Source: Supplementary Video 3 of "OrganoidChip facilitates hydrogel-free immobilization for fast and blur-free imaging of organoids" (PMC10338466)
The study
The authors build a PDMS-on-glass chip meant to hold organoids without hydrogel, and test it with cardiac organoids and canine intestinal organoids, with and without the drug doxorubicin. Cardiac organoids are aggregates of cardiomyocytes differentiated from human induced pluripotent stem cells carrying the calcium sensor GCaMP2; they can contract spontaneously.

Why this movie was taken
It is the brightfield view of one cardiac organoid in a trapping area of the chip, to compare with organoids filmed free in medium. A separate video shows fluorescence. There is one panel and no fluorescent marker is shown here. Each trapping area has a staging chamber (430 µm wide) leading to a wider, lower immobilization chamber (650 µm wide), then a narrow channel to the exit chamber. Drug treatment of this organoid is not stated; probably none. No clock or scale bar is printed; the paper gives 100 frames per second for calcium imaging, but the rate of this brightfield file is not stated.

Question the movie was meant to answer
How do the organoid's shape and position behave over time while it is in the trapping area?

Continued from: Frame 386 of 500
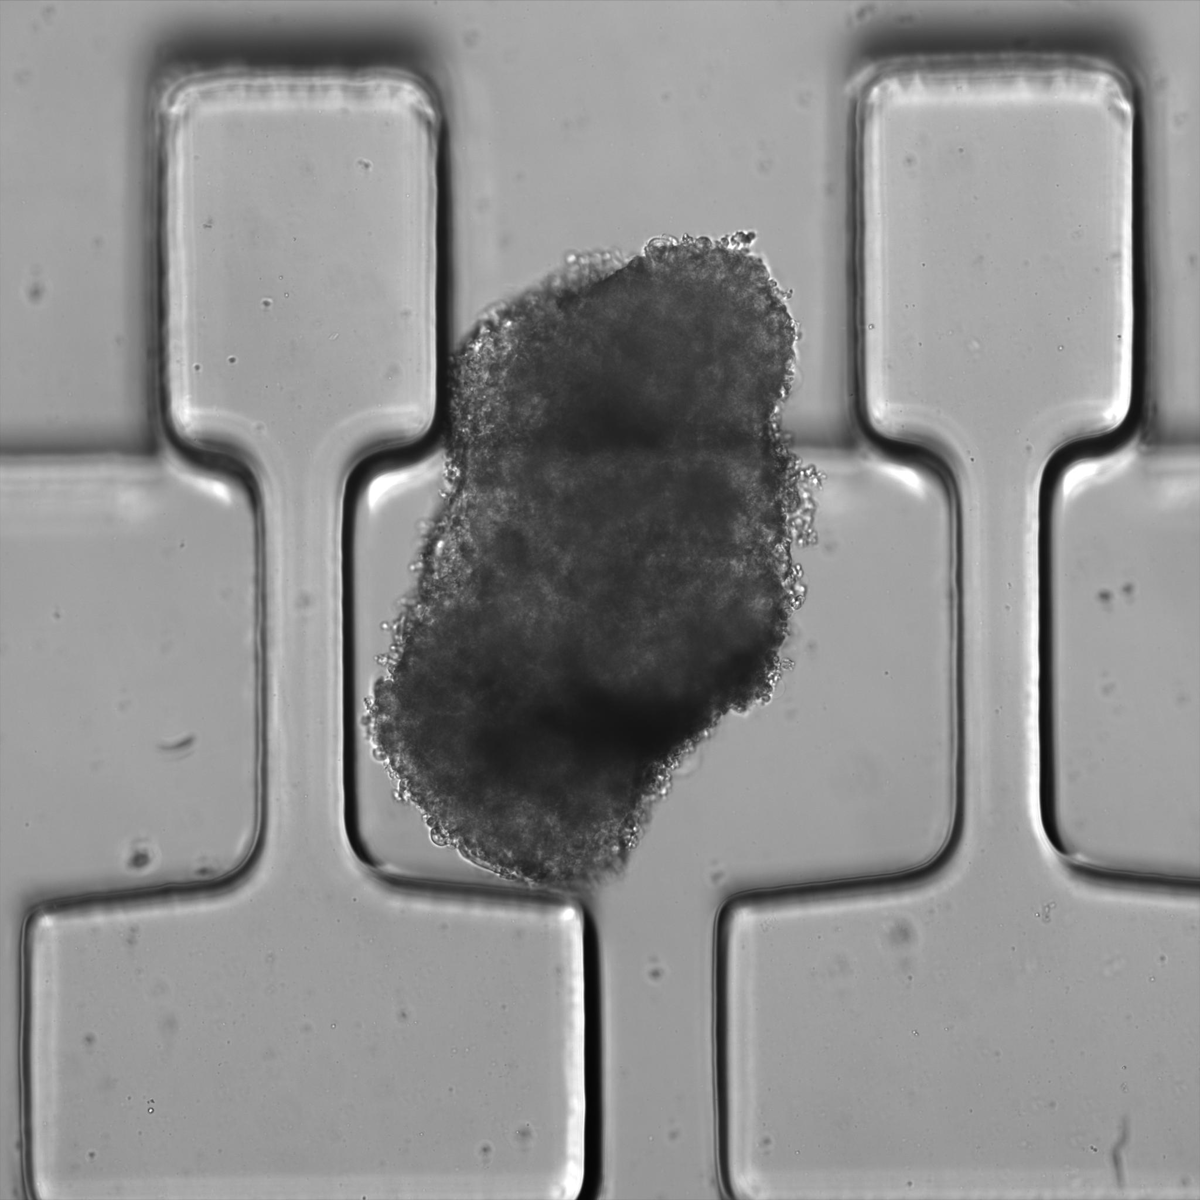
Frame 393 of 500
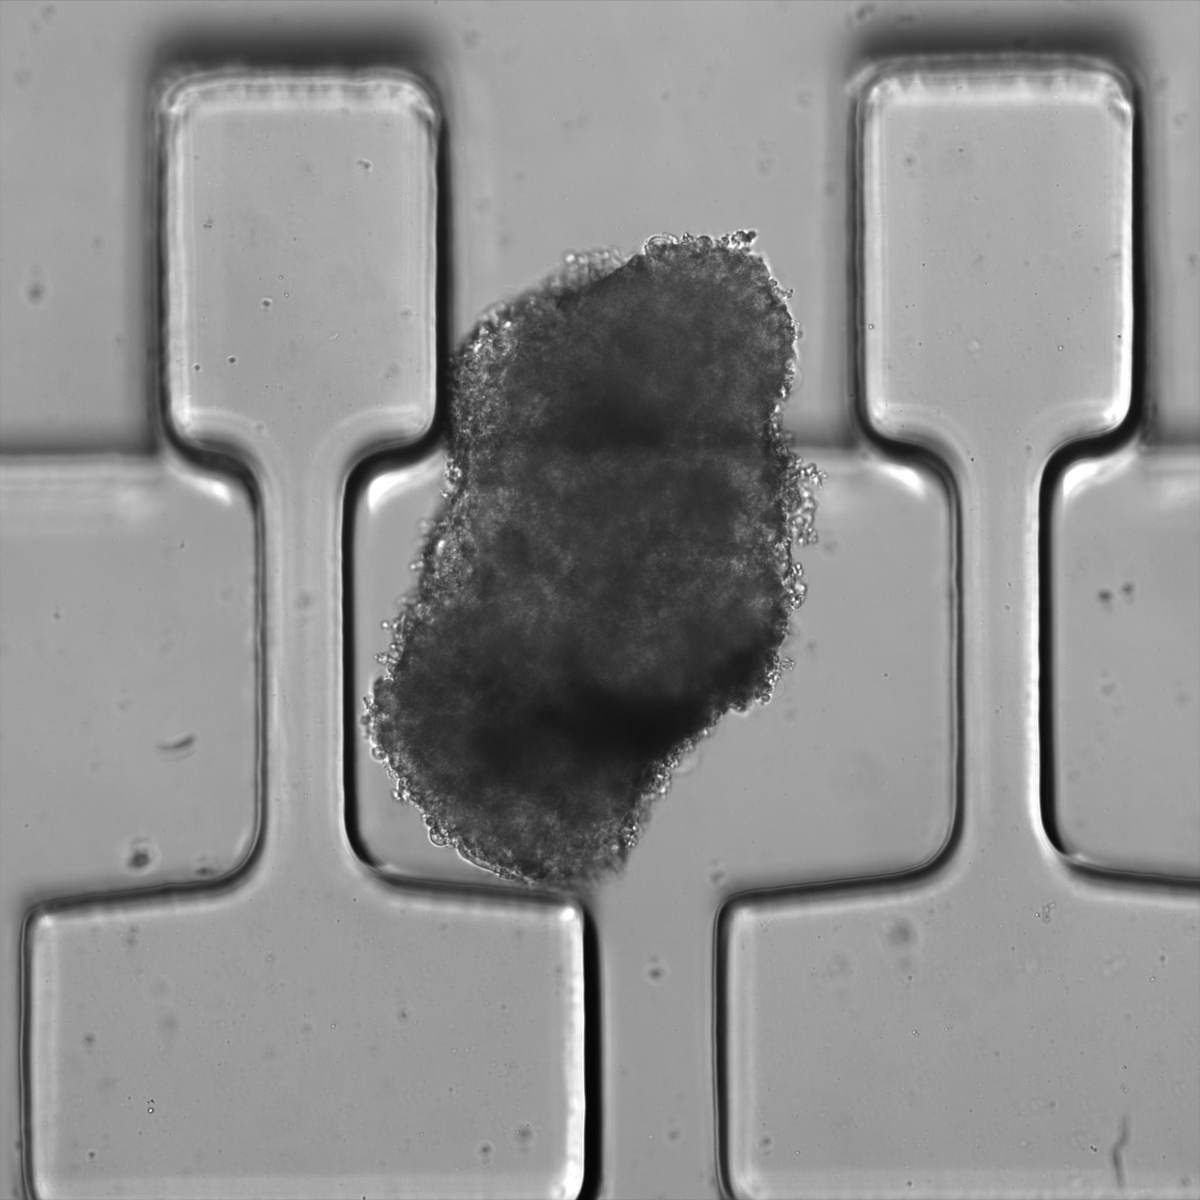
The organoid is late in its second relaxation, with about 30% of the deformation left by frame 393. The lower corner-side flank and the staging end are about 1 µm from rest, and the dark spot about 1.5 µm. The return is slowing as active force fades and passive recoil takes over.

At 100 frames per second the beat is just under 0.6 s old, and its time course still matches the first. The exit end has withdrawn most of its push toward the channel mouth, so the tissue is returning toward the same seat against the corner and the exit-side wall.

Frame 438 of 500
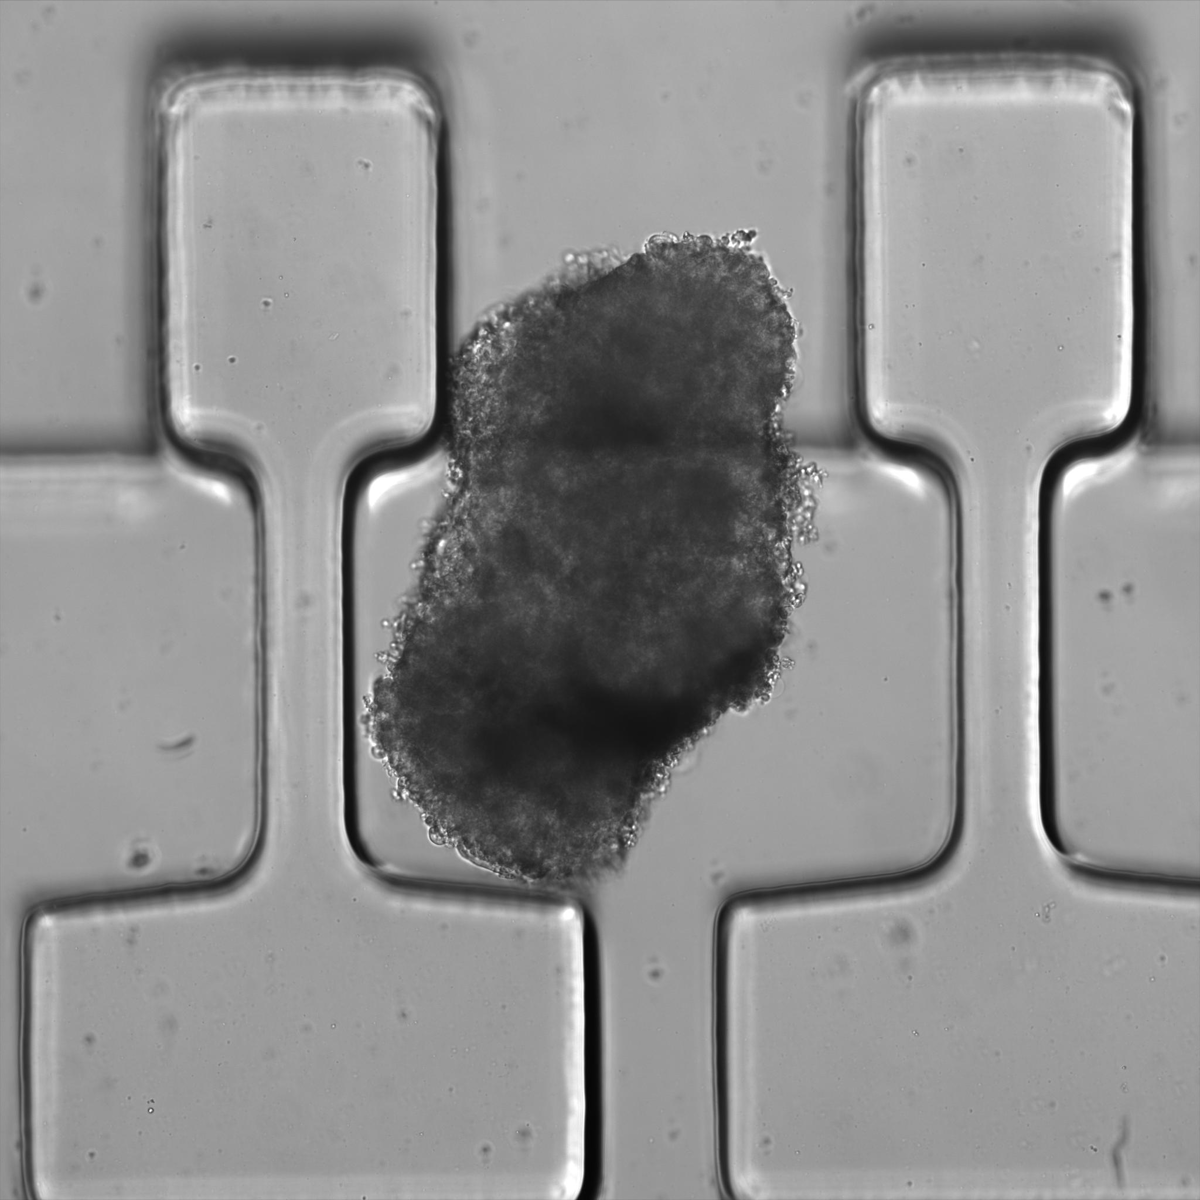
The organoid finishes its second beat and returns to diastole. The remaining recoil is essentially over by about frame 420, and by frame 438 the tracked parts lie within about 0.5 µm of their resting places. Slow viscoelastic settling again forms the tail.

At 100 frames per second this beat also lasts about 0.8 s. Two successive contractions have now bent and released the tissue in the same way, with the rounded rim cells still attached. The organoid regains the same seat each time, with no accumulated shift toward the exit channel. The hold has therefore survived the tissue's own force twice, although friction and weight might also keep it in place.

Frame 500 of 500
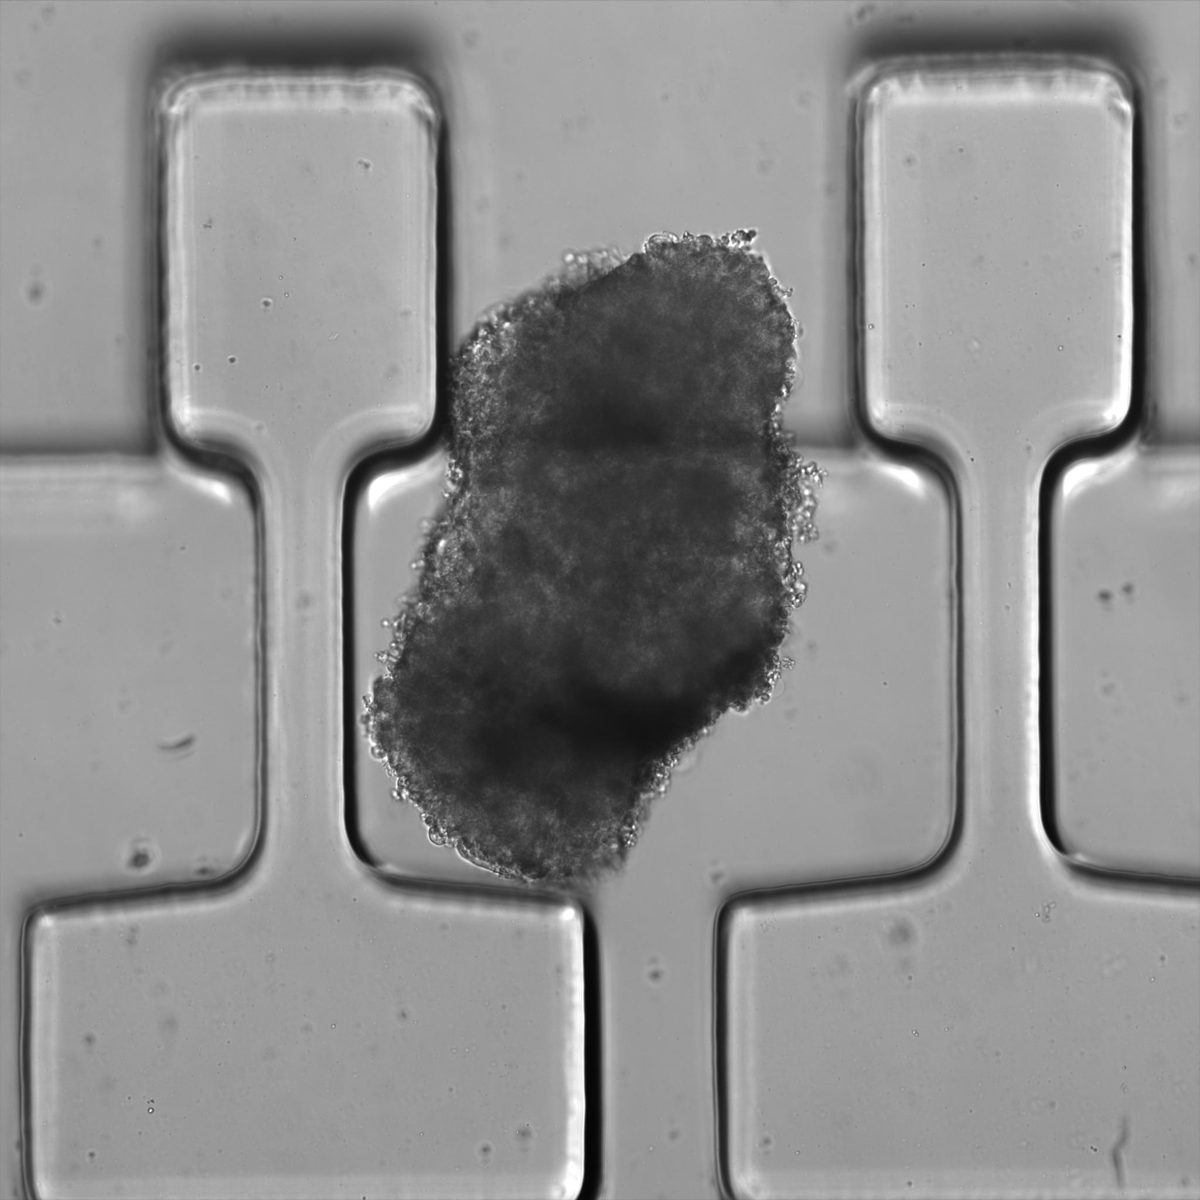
The organoid ends the movie in diastole, seated across the step as it began. Over these last 62 frames nothing contracts. The middle of the tissue completes about 0.2 µm of slow recovery, and the flanks, rounded rim cells and exit end keep their places.

At 100 frames per second the record totals about 5 s and contains two beats. About 1.6 s has passed since the second began, less than the 1.9 s between the two onsets, so the absence of a third does not suggest that the rhythm has stopped.

Shape therefore changes briefly with each beat, while resting shape and position are stable. The tracked parts finish within about 0.3 µm of where they were before the first beat, against peak movements of up to about 6 µm. Slow reshaping over minutes to hours, and the effect of strong flow, remain untested.

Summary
The organoid is a coupled mass of human iPSC-derived cardiomyocytes. In such tissue, action potentials pass through gap junctions, calcium release activates actin and myosin, and calcium removal allows relaxation.

It beats twice. The first contraction begins near frame 145, peaks near 174 and is almost fully released by 225. The second begins near 336, peaks near 366 and is released by about 420. Between them the tissue rests, apart from submicrometre settling, and the chip does not move. The largest regional movements are about 6 µm, about 1% of the organoid's length, and are nearly identical in both beats.

At 100 frames per second, contraction takes about 0.3 s, relaxation about 0.5 s, and the onsets are 1.9 s apart (about 31 per minute). The rhythm may not be steady: frame 1 is already fully relaxed, so the pause before the first beat probably made that interval longer than 1.9 s. A companion calcium movie (Supplementary Video 4), apparently of this organoid in the same seat, shows a GCaMP rise every 166 to 178 frames, which supports reading these deformations as calcium-driven beats.

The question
Yes, for a few seconds. Shape changes slightly and reversibly with each beat, and position is stable. The staging end withdraws about 4 µm, the lower corner-side flank leaves the side wall by about 6 µm, and the exit end slides nearly 6 µm toward the channel mouth. After two beats the tracked parts lie within about 0.3 µm of their places before the first, without net rotation or drift into the exit channel.

The hold was thus tested by the tissue's own force. This movie has no unconfined control, known flow or long duration. In Supplementary Video 2, a different beating cardiac organoid with no chamber walls in view drifts by more than a third of its length over about 17 beats. The contrast fits confinement by the chip, but the organoids, recording lengths and any flow differ. Reshaping over hours is untested.

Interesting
1. The deformation is uneven. The staging part compacts by about 0.5% in projected area, the middle expands by more than 1%, and the exit part mostly shifts toward the channel mouth. Contractile strength or stiffness may be patchy, or wall contact may redirect the strain. Sure of the unevenness, unsure of the cause. Releasing the organoid and mapping strain with GCaMP2, then staining troponin, could separate these.

2. The rounded rim cells stay attached through both beats, moving with the edge. They could be dying cells held by matrix, or living non-myocytes. Sure they stay; their identity is a guess. Viability dyes and lineage markers, filmed over hours, would test it.

3. The tissue may consist of two functional parts. It is elongated and waisted, and in the companion calcium movie the whole mass begins to brighten within about 0.02 s, but the exit lobe and adjoining corner-side flank peak about 0.1 s earlier and decay sooner than the staging end and free flank. Here too the lower corner-side flank relaxes first. Fused aggregates of different maturity could explain this, as could regional differences in calcium handling. Sure of the timing difference, unsure of its origin; the dark bands could equally be folds or thick tissue. Voltage mapping and staining for calcium-handling proteins would help.

